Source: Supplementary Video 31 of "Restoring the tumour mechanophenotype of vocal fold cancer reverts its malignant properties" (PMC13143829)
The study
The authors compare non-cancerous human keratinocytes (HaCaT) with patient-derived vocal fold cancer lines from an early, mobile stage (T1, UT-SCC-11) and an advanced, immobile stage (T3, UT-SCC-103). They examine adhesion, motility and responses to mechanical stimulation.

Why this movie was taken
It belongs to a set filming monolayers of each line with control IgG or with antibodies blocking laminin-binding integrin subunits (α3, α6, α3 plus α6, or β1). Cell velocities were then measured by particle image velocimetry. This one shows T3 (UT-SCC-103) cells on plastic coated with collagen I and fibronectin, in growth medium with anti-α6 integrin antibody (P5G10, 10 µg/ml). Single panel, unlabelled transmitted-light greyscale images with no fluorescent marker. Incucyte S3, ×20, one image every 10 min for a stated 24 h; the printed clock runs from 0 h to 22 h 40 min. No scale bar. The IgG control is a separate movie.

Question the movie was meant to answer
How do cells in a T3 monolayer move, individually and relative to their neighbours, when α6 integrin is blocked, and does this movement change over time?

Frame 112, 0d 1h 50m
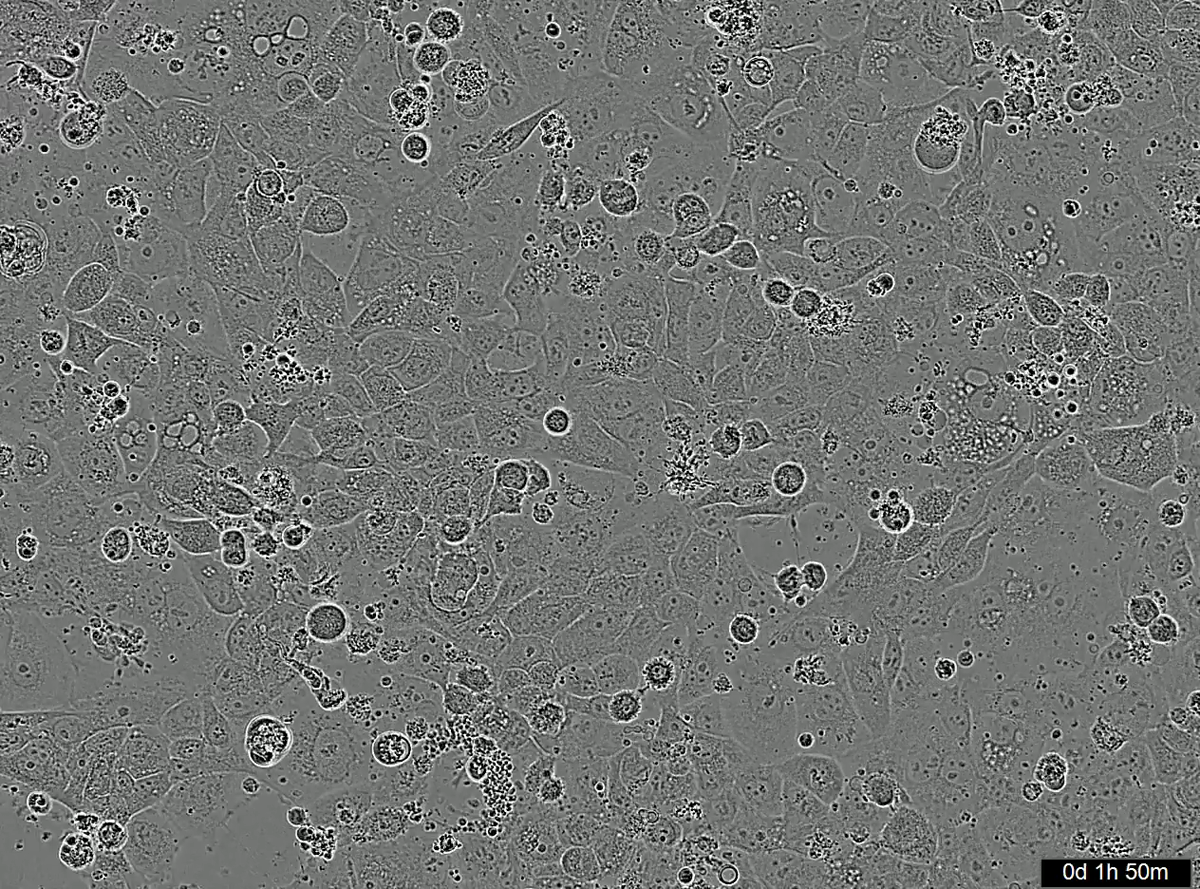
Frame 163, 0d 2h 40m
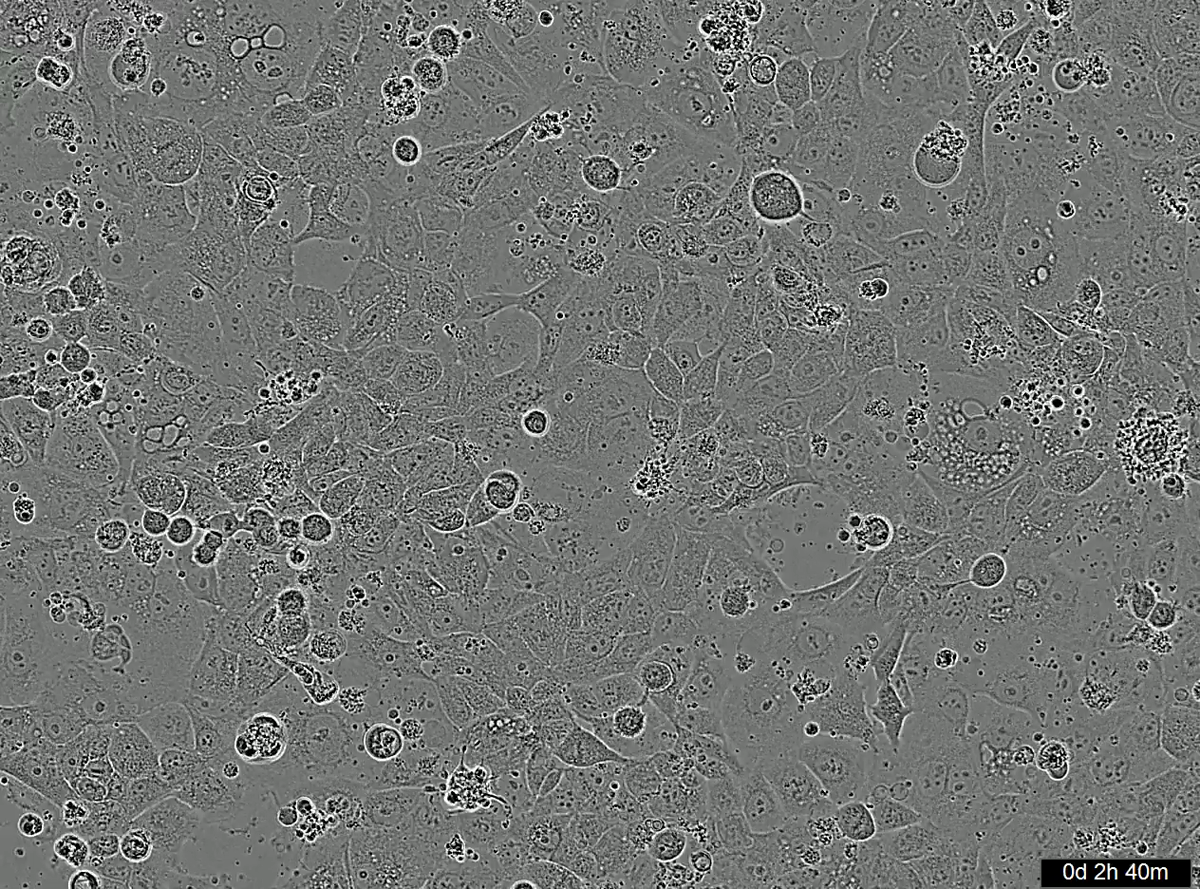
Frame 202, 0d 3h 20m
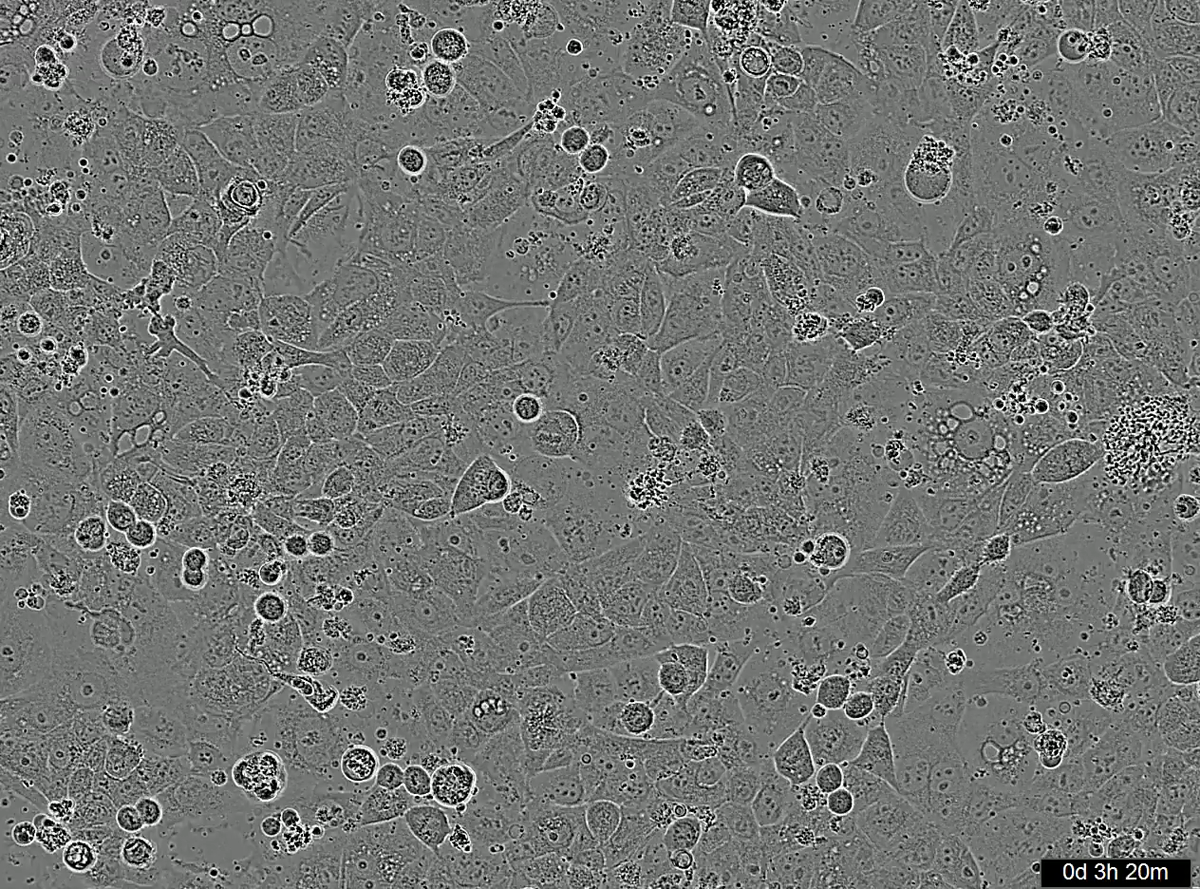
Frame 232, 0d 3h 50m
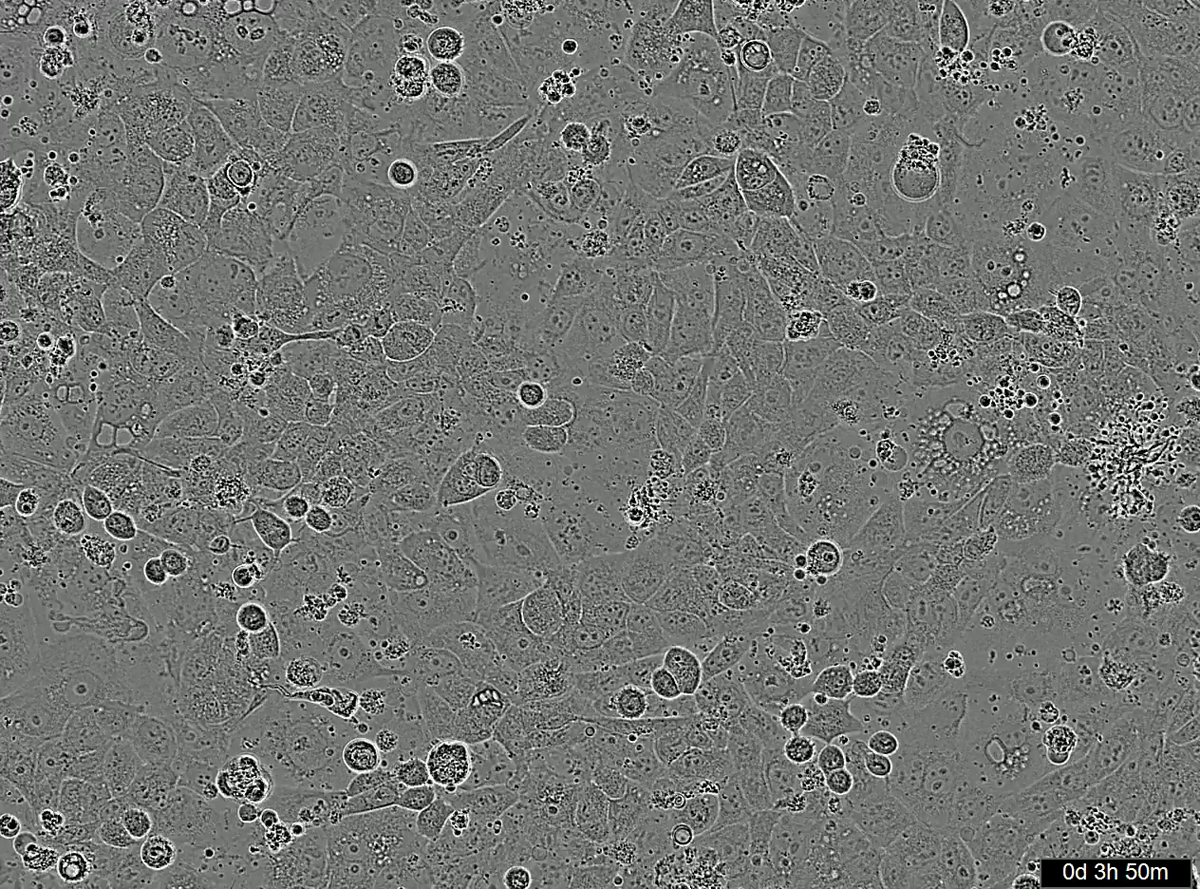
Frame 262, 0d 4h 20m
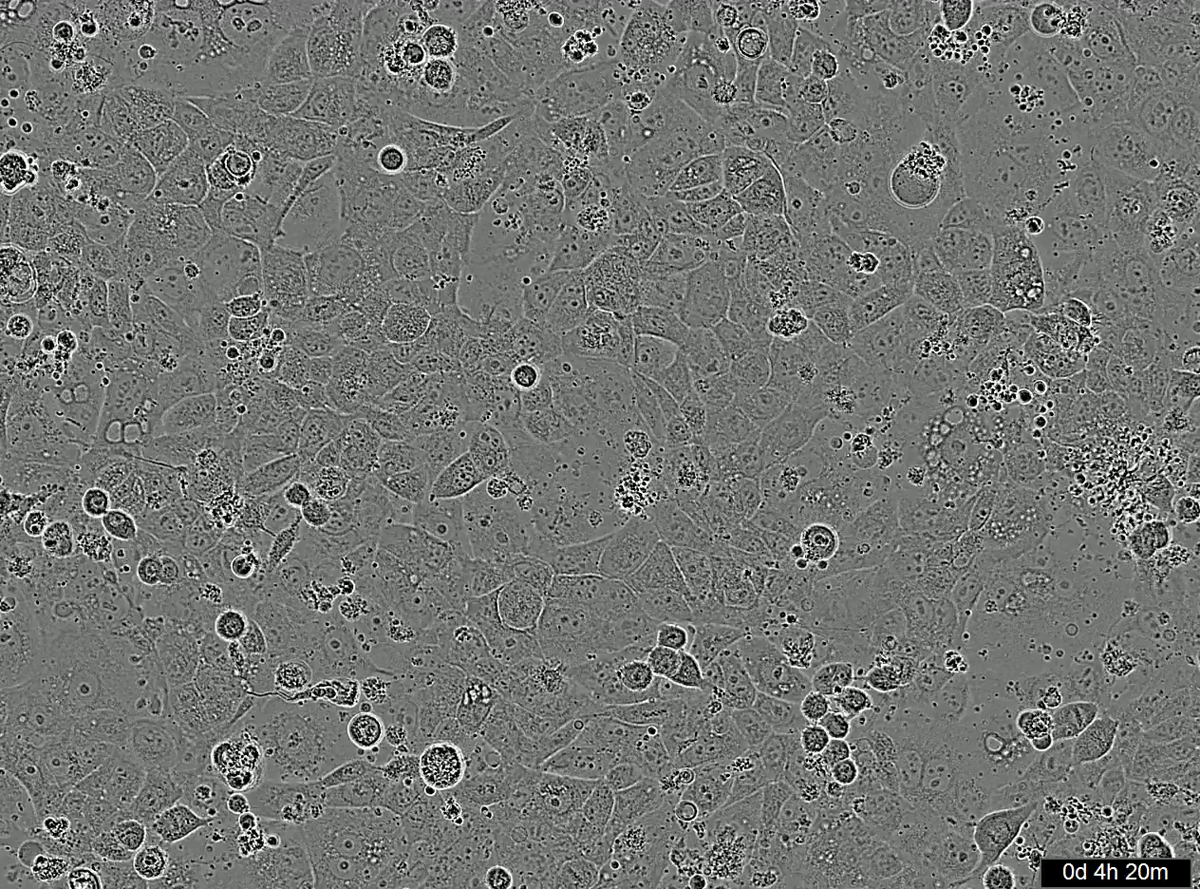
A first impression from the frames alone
Scattered cell remains seem to be gathered into one body, hold for about two hours, then break up again. Frames: a vesicle-filled spread cell is a loose trail of bright granules at 1h50m. By 2h30m the same place holds a compact spiky cluster with radiating threads, and by 3h10m-3h20m a large, sharply bordered granular sphere. The sphere stays intact until about 5h10m, then is a ragged granular cluster at 5h40m that persists. The notes treat 1h50m as a simple death and do not link these stages. Inference: a neighbour, possibly another carcinoma cell, gathered up or engulfed the debris, rounded while loaded, and later died or burst; or the first cell blebbed violently and partly recovered before dying. Unrelated cells arriving at the same spot is the main alternative. If real, clearance can kill the clearing cell, and granular spheres would not all be primary deaths.

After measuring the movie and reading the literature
Dying cell's blebs pull into a ball
What looks like cell debris being swept up by a neighbour is most likely one dying cancer cell that bubbles all over, shrinks, rounds into a granular ball for about two hours and then breaks up, a course that two other cells in this film and one in the control film also seem to follow.

No caspase, membrane or two-colour dye was used, so neither apoptosis nor uptake by a neighbour can be tested directly. What can be tested is where the material goes.

The first reader linked four sightings at one place and suggested that scattered remains were gathered into one body, perhaps by a neighbour. The link is right. A vacuole-packed spread cell loses its vacuoles at 1h40, a C-shaped carpet of granules appears at 1h50, closes by 2h10, turns spiky at 2h20, compacts on thin threads by 2h40, and is a sharp-edged granular sphere from 2h50 to about 5h00 before turning ragged by 5h40. The connected body shrinks from about 6000 pixels (with one touching cell) to about 1850, nearly in place after 2h00. From 2h00 almost no granular texture is left outside it, so the granules do not scatter. Continuity is weaker in the first two steps, where successive outlines overlap by only 0.48 and 0.67.

The gathering does not need a gatherer. One flat cell pulling in its own attached blebs would give the same shrinking body and radial threads. No outside cell is seen to cover it, and the cell touching from the left divides beside the finished sphere at about 3h20. Two dark rounded bodies in the carpet remain unexplained, and the carpet's origin falls within one 10-minute gap.

The course is not unique, but it is not the rule. Of the nine largest sudden-granule events in this movie, three, including this one, compact and become spheres; the 16h40 case begins as a flat cell with clear nucleoli. The other six do not shrink within 50 minutes. One T3 IgG event, from 7h30, looks the same, which suggests that a6 blocking is not required, but the area measure does not confirm its shrinkage at 50 minutes. Two further cases, in anti-a3 and T1 IgG, are unclear, and three NC deaths show no sphere. My earlier claim that contraction occurs in all four other movies is withdrawn.

The best account, at about 80%, is apoptosis-like death with a rounded stage before breakdown. Partial recovery first is not excluded, but neither sphere followed long enough respread. Clearance killing the clearing cell is not supported. In three selected cases the granular sphere was a later stage of a death that was already visible.

The source paper analyses velocity and alignment here and was not found to discuss death. Stepwise disassembly is known, as is coalescence in recovering cells; only the sphere stage remains undescribed in the passages I read.

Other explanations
1) A neighbour gathers or engulfs the debris, rounds while loaded, later dies (first reader's lead idea): about 7%. For: cells and threads touch the body on the left; dark rounded bodies of unknown origin sit in the carpet at 1h50-2h10; overlap is low at that step. Against: the left neighbour is a distinct cell that rounds and divides at about 3h20; no cell is seen covering the granules; the 16h40 and 5h30 cells change shape in the same way without a visible engulfer. 2) Partial recovery, then death (reader's second option): about 8%. For: a smooth sharp edge for about 2 h. Against: no respreading (index to 21h40; 5h30 cell to 11h10). 3) Unrelated intact cell arriving: about 4%. Against: successive bodies overlap 0.74-0.92 from 2h10 to 3h00 (0.48-0.67 before), and threads persist. 4) Drift, focus or repeated-frame artefact: under 1%; drift is a few pixels and neighbours are stable. 5) Vacuole-driven (methuosis-like) rupture: possible trigger for the index cell only; the 16h40 cell was not visibly vacuolated.

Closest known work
Nearest opened: PMC4490561 (passages): apoptotic disassembly in steps - blebbing, protrusions, fragmentation - filmed by DIC, with A431 squamous and HeLa cells also tested. Same: blebs, then thin processes, then fragments. Left as different: a bleb carpet that compacts into a smooth-edged sphere for about 40 min to hours before breaking up was not in the passages read. PMC12401683 (passages): same steps, then secondary necrosis of uncleared corpses; same late breakdown, macrophages, no sphere in passages read. PMC6170572 (passages): anastasis review; apoptotic fragments of HeLa and H446 cells coalesce after the stimulus is removed; same reuniting of parts, but those cells regain normal shape and here the cell does not. Abstract only: PMC12384366 (HeLa apoptosis with spines, contraction, blebbing), PMC11390485 (non-professional clearance of dying cells), PMC3118192 (methuosis).

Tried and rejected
Withdrawn: my earlier statement that blebbing deaths contract in all 4 other movies. Measured, the fraction of added textured area kept at 50 min is mixed: main 0.15-2.42; IgG -0.20 to 1.11; anti-a3 -1.12 to 2.42; T1 IgG 0.39-1.73; NC IgG 0.95-0.97, i.e. no shrinkage in 0 of 3 by then. The disc measure is contaminated by neighbours, and some hits are not deaths. Even the positive cases are not steadily falling: 5h30 rises 4470 to 4884 before falling, 16h40 goes 3062 to 3272, and the index disc ends at 3184 after 3027. Low-threshold tracking merged the sheet. Searched every image 1h20-6h40 for an engulfing neighbour: none seen. A granular cluster elsewhere stays starburst debris with no sphere. Another large vacuolated cell rounds at about 8h and divides or cleaves at about 9h50 without a carpet, so vacuoles do not predict this course. No respreading of spheres.

